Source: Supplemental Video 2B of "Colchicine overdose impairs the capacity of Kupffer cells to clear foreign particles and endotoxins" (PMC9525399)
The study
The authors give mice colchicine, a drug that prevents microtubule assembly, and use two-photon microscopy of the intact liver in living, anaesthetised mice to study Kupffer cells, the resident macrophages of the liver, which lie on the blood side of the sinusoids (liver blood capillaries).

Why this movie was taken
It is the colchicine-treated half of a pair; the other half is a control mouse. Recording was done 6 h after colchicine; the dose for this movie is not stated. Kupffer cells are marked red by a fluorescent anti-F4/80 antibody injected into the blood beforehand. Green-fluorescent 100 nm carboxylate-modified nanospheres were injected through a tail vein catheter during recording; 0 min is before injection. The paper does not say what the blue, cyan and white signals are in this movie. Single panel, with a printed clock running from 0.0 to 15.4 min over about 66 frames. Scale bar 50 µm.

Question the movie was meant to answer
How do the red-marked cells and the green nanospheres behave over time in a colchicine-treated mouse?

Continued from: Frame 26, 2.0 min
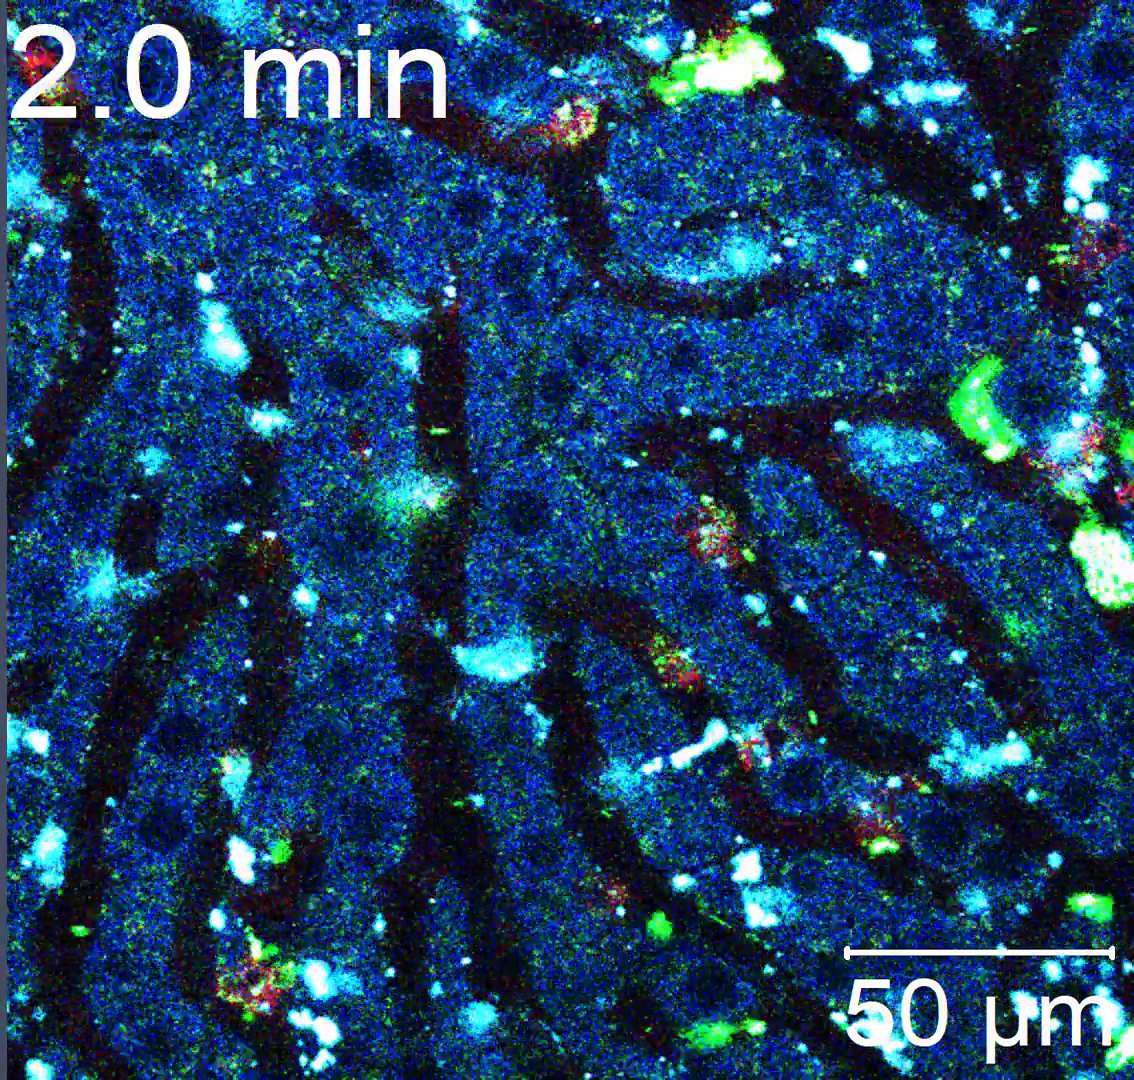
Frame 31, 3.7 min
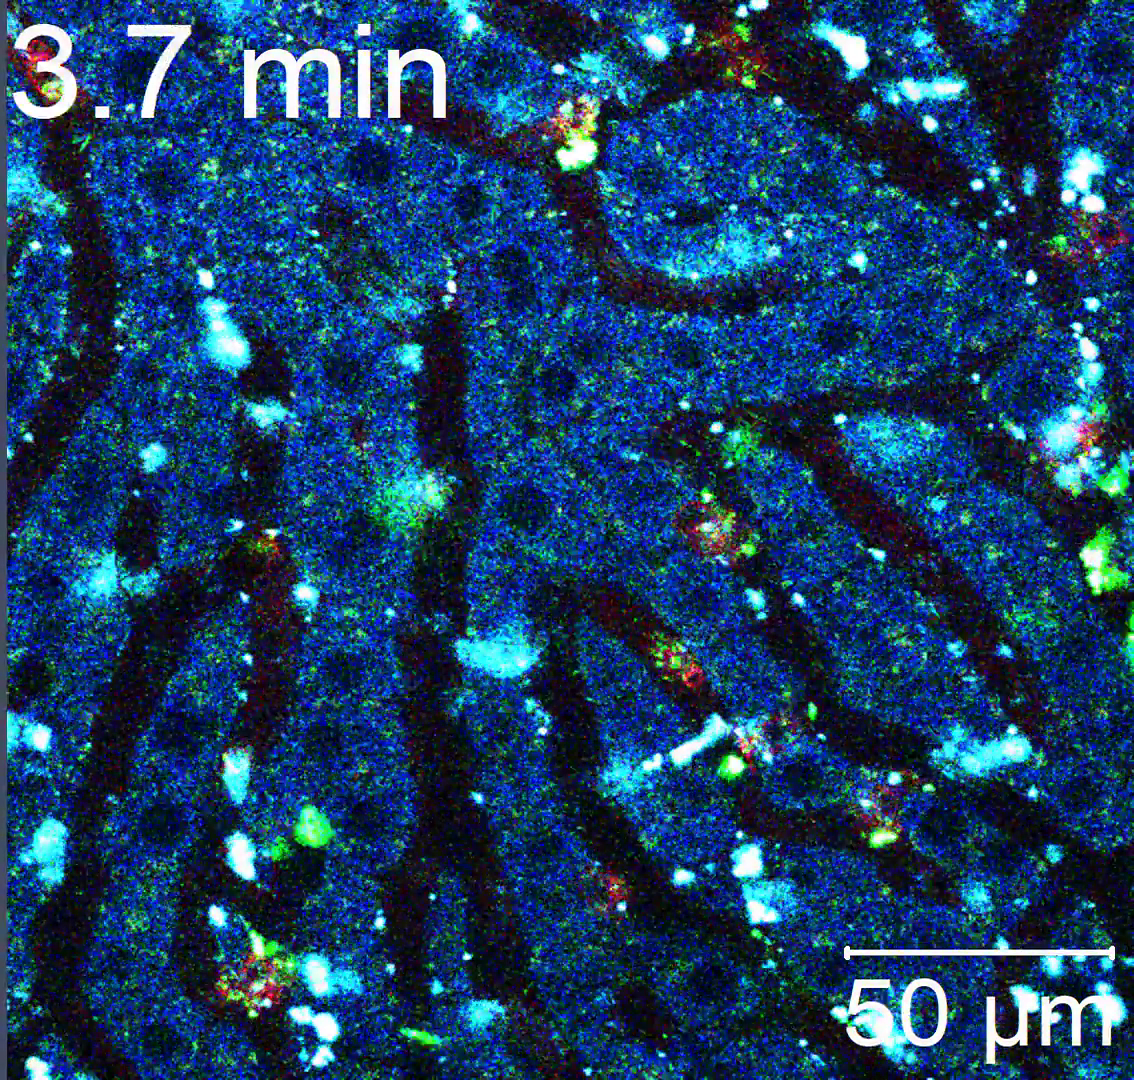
Flow is dislodging large bodies, while Kupffer cells keep smaller deposits. The upper mass sat over its F4/80 patch until 2.7 min, stretched to about 45 µm down the sinusoid by 3.0 min, and was gone from there by 3.4 min. It was therefore not engulfed. Specks remain on the exposed Kupffer cell, but this cell already held several before the mass arrived, so the contact need not have left them. Stretching to that length favours a soft aggregate or a string of cells over the single crawling leukocyte I suggested earlier. The crescent briefly gained a side arm, perhaps by meeting another body, then disappeared between 3.0 and 3.4 min. The body farther along the right-hand sinusoid has shrunk but persists.

The Kupffer cell nearest the upper mass gained a compact body at 2.7 min and has held it for a minute, the best new capture candidate. Deposits persist on several others. Free particles now seem scarce in the blood. Binding clearly works six hours after colchicine; internalisation remains unresolved.

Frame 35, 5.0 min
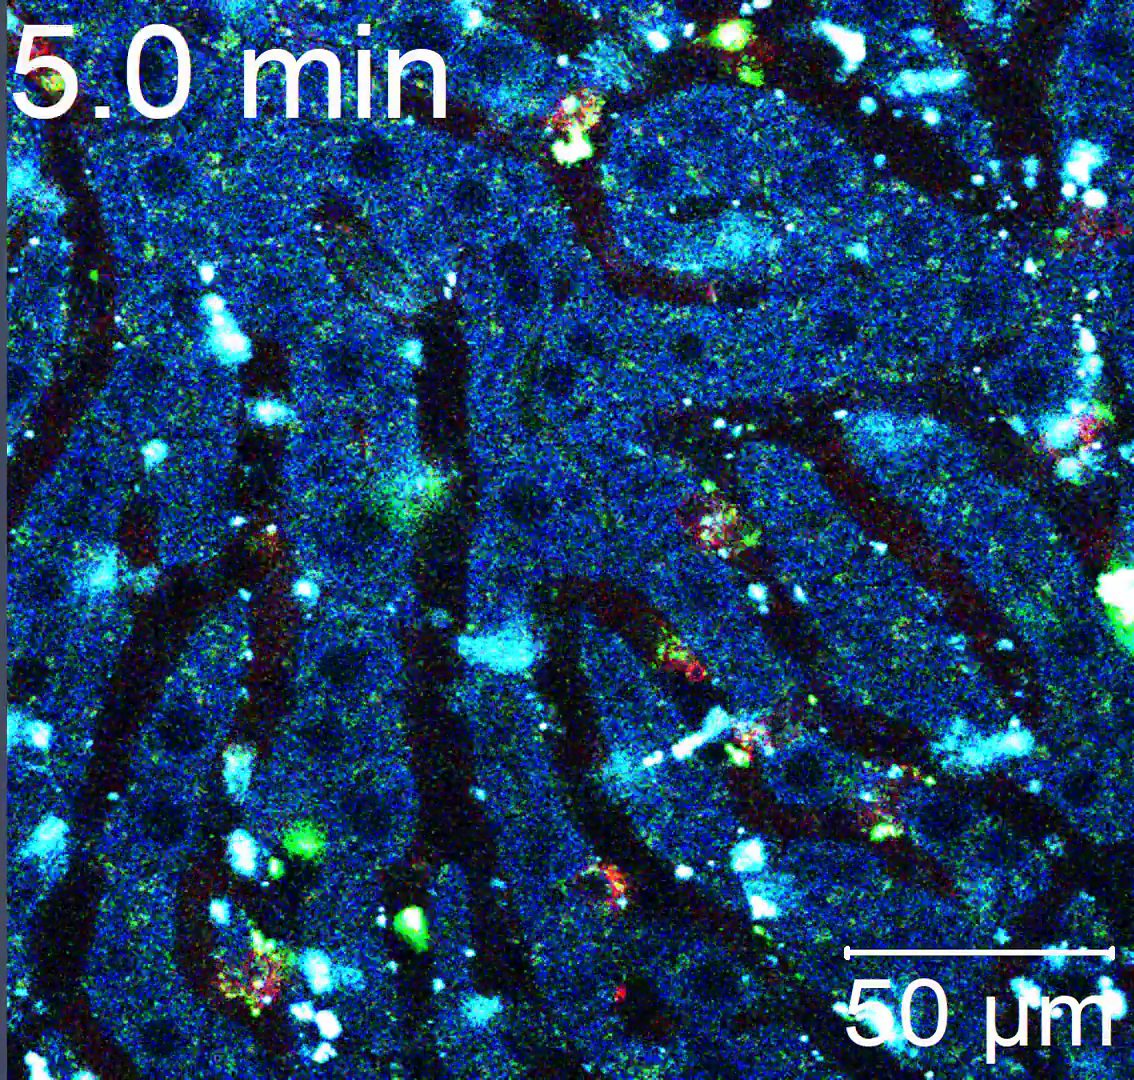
Kupffer cells are keeping the particles they hold while large nanosphere bodies still enter and leave the sinusoids, so delivery outlasts the early wave although fine streaks stay scarce. Most new arrivals are brief. One body at a sinusoid junction, already there and compact at 3.4 min, loosened into a patch by 3.7 min, tightened again over about a minute, then left without being captured. Loosening and tightening in place favours a soft aggregate or an adherent blood cell held briefly on the wall. Another, away from any clear F4/80 signal, has barely moved throughout.

The upper Kupffer cell's compact body has now stayed for over two minutes, strengthening it as a capture. The neighbour exposed when the upper mass left now has a new body against it, too recent to judge. A Kupffer cell near the junction gained edge deposits at 4.0 min and retains some of them.

The right-hand body that I described as shrinking has shifted along and become larger and brighter, perhaps by merging with another. Hepatocytes still show no clear gain, and internalisation remains unproven.

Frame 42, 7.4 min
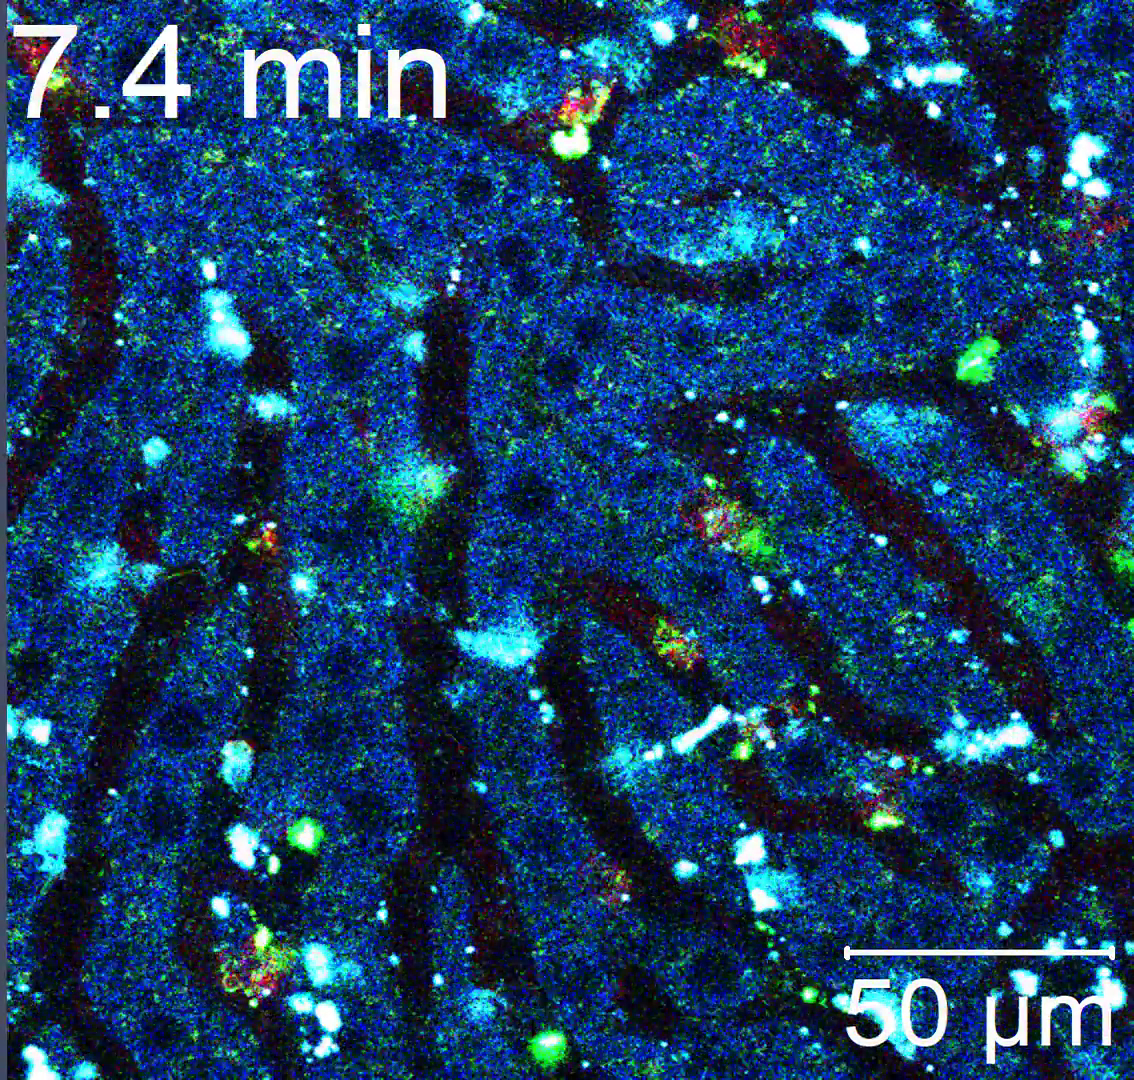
Kupffer cells are holding their small deposits while large nanosphere bodies keep passing through, so binding remains stable as delivery thins out. The longest-held deposit lies along the edge of the lower-right Kupffer cell: present since 0.5 min, it has grown only from about 17 to 26 µm² and stayed where it bound. The upper Kupffer cell has kept its compact body for over four and a half minutes. Its neighbour lost most of the body against it by 5.4 min, re-exposing F4/80 but keeping a small deposit at its edge. The central Kupffer cell gained a larger patch at 7.0 min, beside an existing deposit, and still holds it.

Most large bodies remain transient: the bright right-hand one largely left within about 20 s, and one at a sinusoid junction was seen only at 6.4 min. Another near the bottom has stayed for a minute without clear F4/80, so arrest alone does not identify Kupffer uptake.

Loading is partial. About 40% of the F4/80-marked area now carries nanosphere signal, against nearly 90% at this time in the paired control, where whole cell bodies have filled. Specks mixed among F4/80 in several cells fit some internalisation, but surface-bound spheres could look the same.

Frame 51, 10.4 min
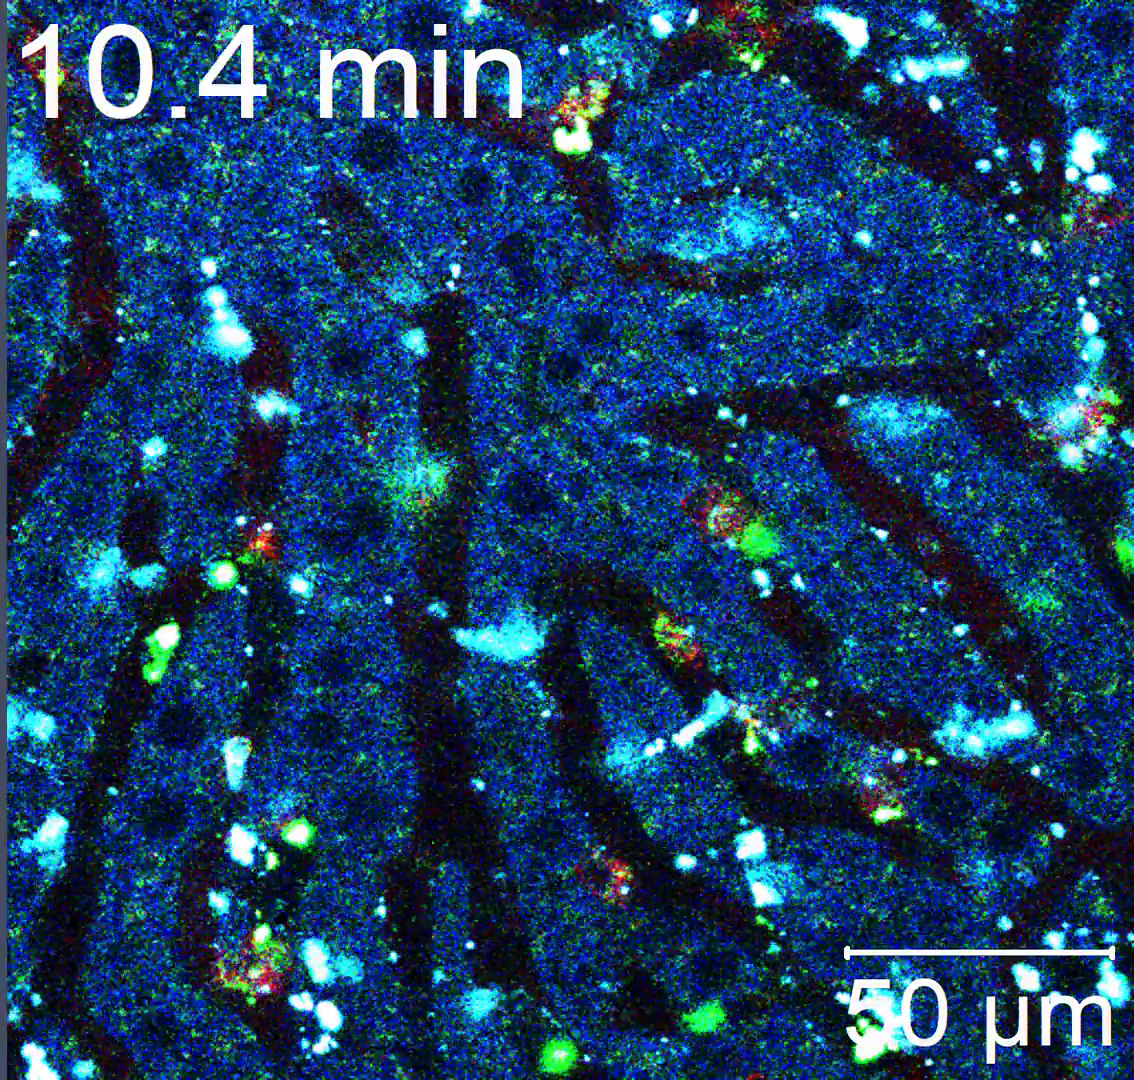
Large nanosphere bodies are now arresting in the sinusoids, so my last note's "most remain transient" no longer fits the new arrivals. One enters the left branch by 7.7 min, elongates and slips several micrometres along it, then holds from 8.4 min. A rounder one stops beside the left Kupffer cell by 8.4 min and stays about two minutes, with specks bridging the gap to the F4/80 patch. That cell may be catching it, but their bulks do not overlap. The body near the right-hand sinusoid junction, by contrast, has gone by 7.7 min.

Another body, arriving near the bottom by 8.4 min, creeps only about 6 µm in two minutes. That suits a leukocyte crawling with spheres, or a wedged aggregate shifting slightly.

The upper Kupffer cell has kept its body for over seven and a half minutes, and the central one its patch for over three, now more compact. Retention by Kupffer cells is therefore durable six hours after colchicine, though internalisation remains unproven.

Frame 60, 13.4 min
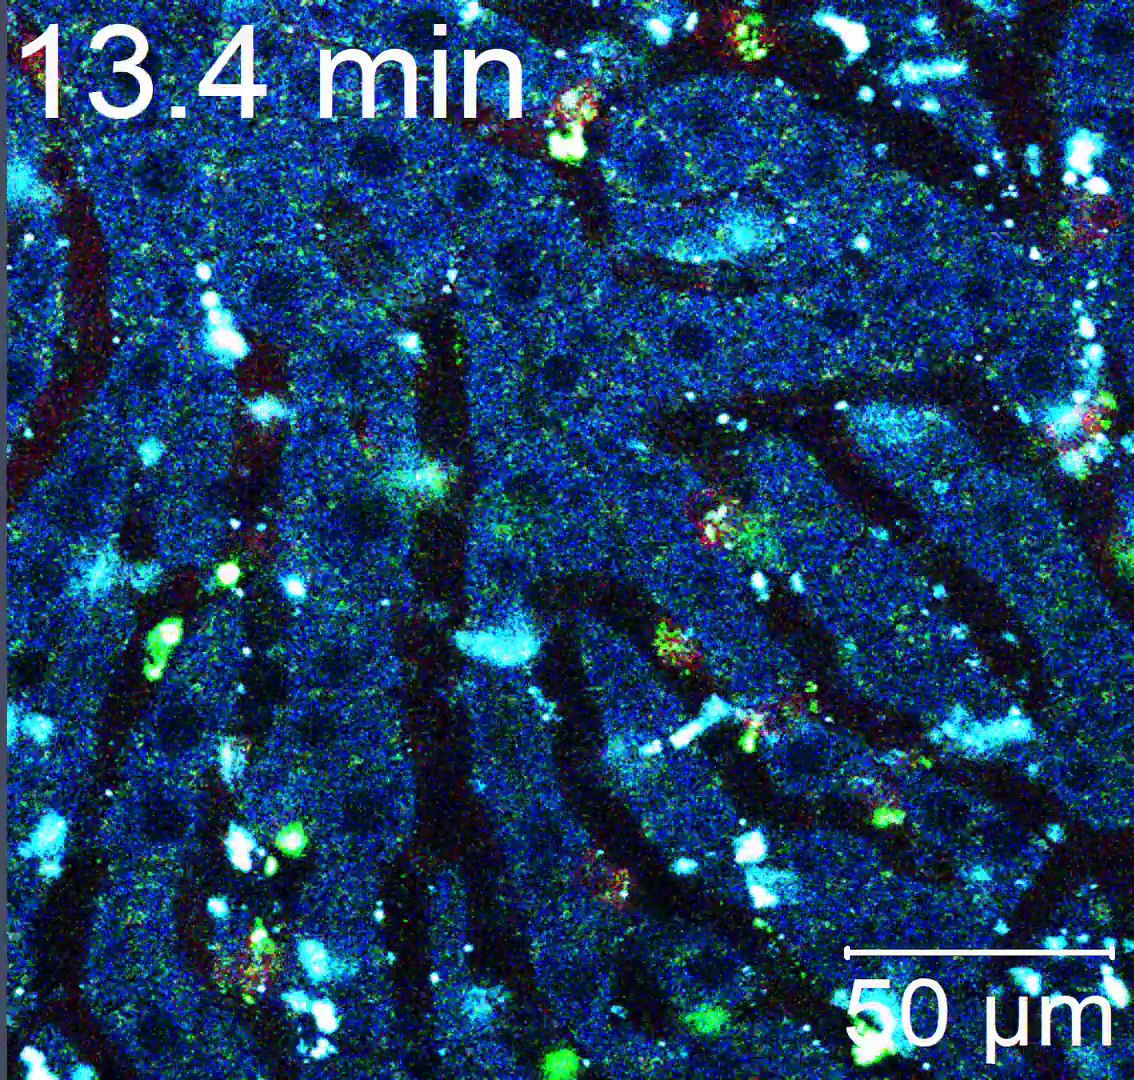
The sinusoids have entered a quiet phase: nanospheres already held mostly stay put, and no large new body settles, so delivery to this field has probably almost ended. The upper Kupffer cell has now kept its compact deposit for over ten minutes. The round body beside the left Kupffer cell and the elongated one in the left branch have each stayed about five. The bottom body has nearly stopped creeping, which weakens the crawling-leukocyte idea and favours firm adhesion or wedging. The diffuse patch over the hepatocyte plate has faded to baseline, by release or a depth shift.

A Kupffer cell at the upper edge rearranges its load without adding to it. Its edge deposit shifts about 4 µm toward the F4/80 patch and draws together with other specks between 12.0 and 13.4 min, while neighbouring tissue stays fixed. This could be slow gathering by the cell, or a tilted cell moving through the section. The central cell's patch dims, partly recovers and dims again, while the left cell's F4/80 comes and goes; slight depth shifts are likelier than release or digestion.

Other Kupffer cells neither crawl nor visibly gather their deposits inward, and signal does not spread through their bodies as it had within about five minutes in the paired control. That fits failed uptake or lost microtubule transport, which these frames cannot separate.

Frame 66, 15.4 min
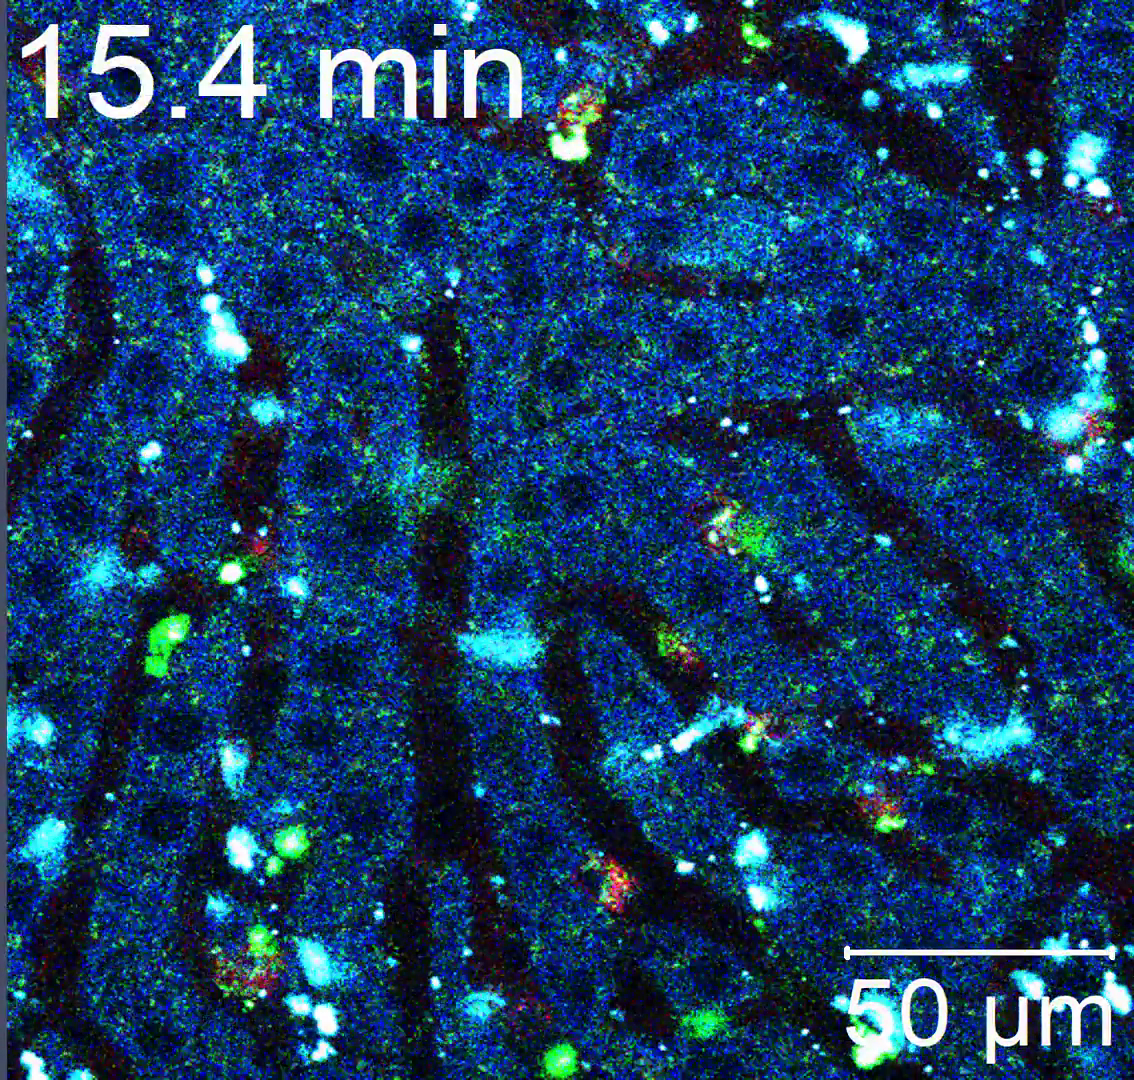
The liver ends the recording in the same quiet state: Kupffer cells keep the nanospheres they hold, and almost no new ones arrive. The lower-right Kupffer cell has held its edge deposit for almost fifteen minutes, the upper one its compact deposit for over twelve, and the arrested bodies in the left branch and beside the left Kupffer cell have stayed about seven. The bottom body also holds, so firm adhesion or wedging remains likelier than crawling.

The remaining changes mostly reflect small depth shifts. The upper-edge Kupffer cell's F4/80 fades gradually, while its gathered specks stay bright. F4/80 also dimmed beside the lower-right deposit and has partly returned, so a weak marker in one optical section does not exclude a Kupffer cell.

Colchicine therefore did not abolish particle binding and retention here, but loading stayed far below the control: about 35–40% of the F4/80-marked area carries nanosphere signal, against about 85% there. A lack of delivery is unlikely to explain this, because the early wave through these sinusoids was at least as dense as in the control. One mouse of each kind cannot settle the size of the effect, and finer resolution is needed to tell poor engulfment from blocked transport to lysosomes. Hepatocytes show no clear gain.

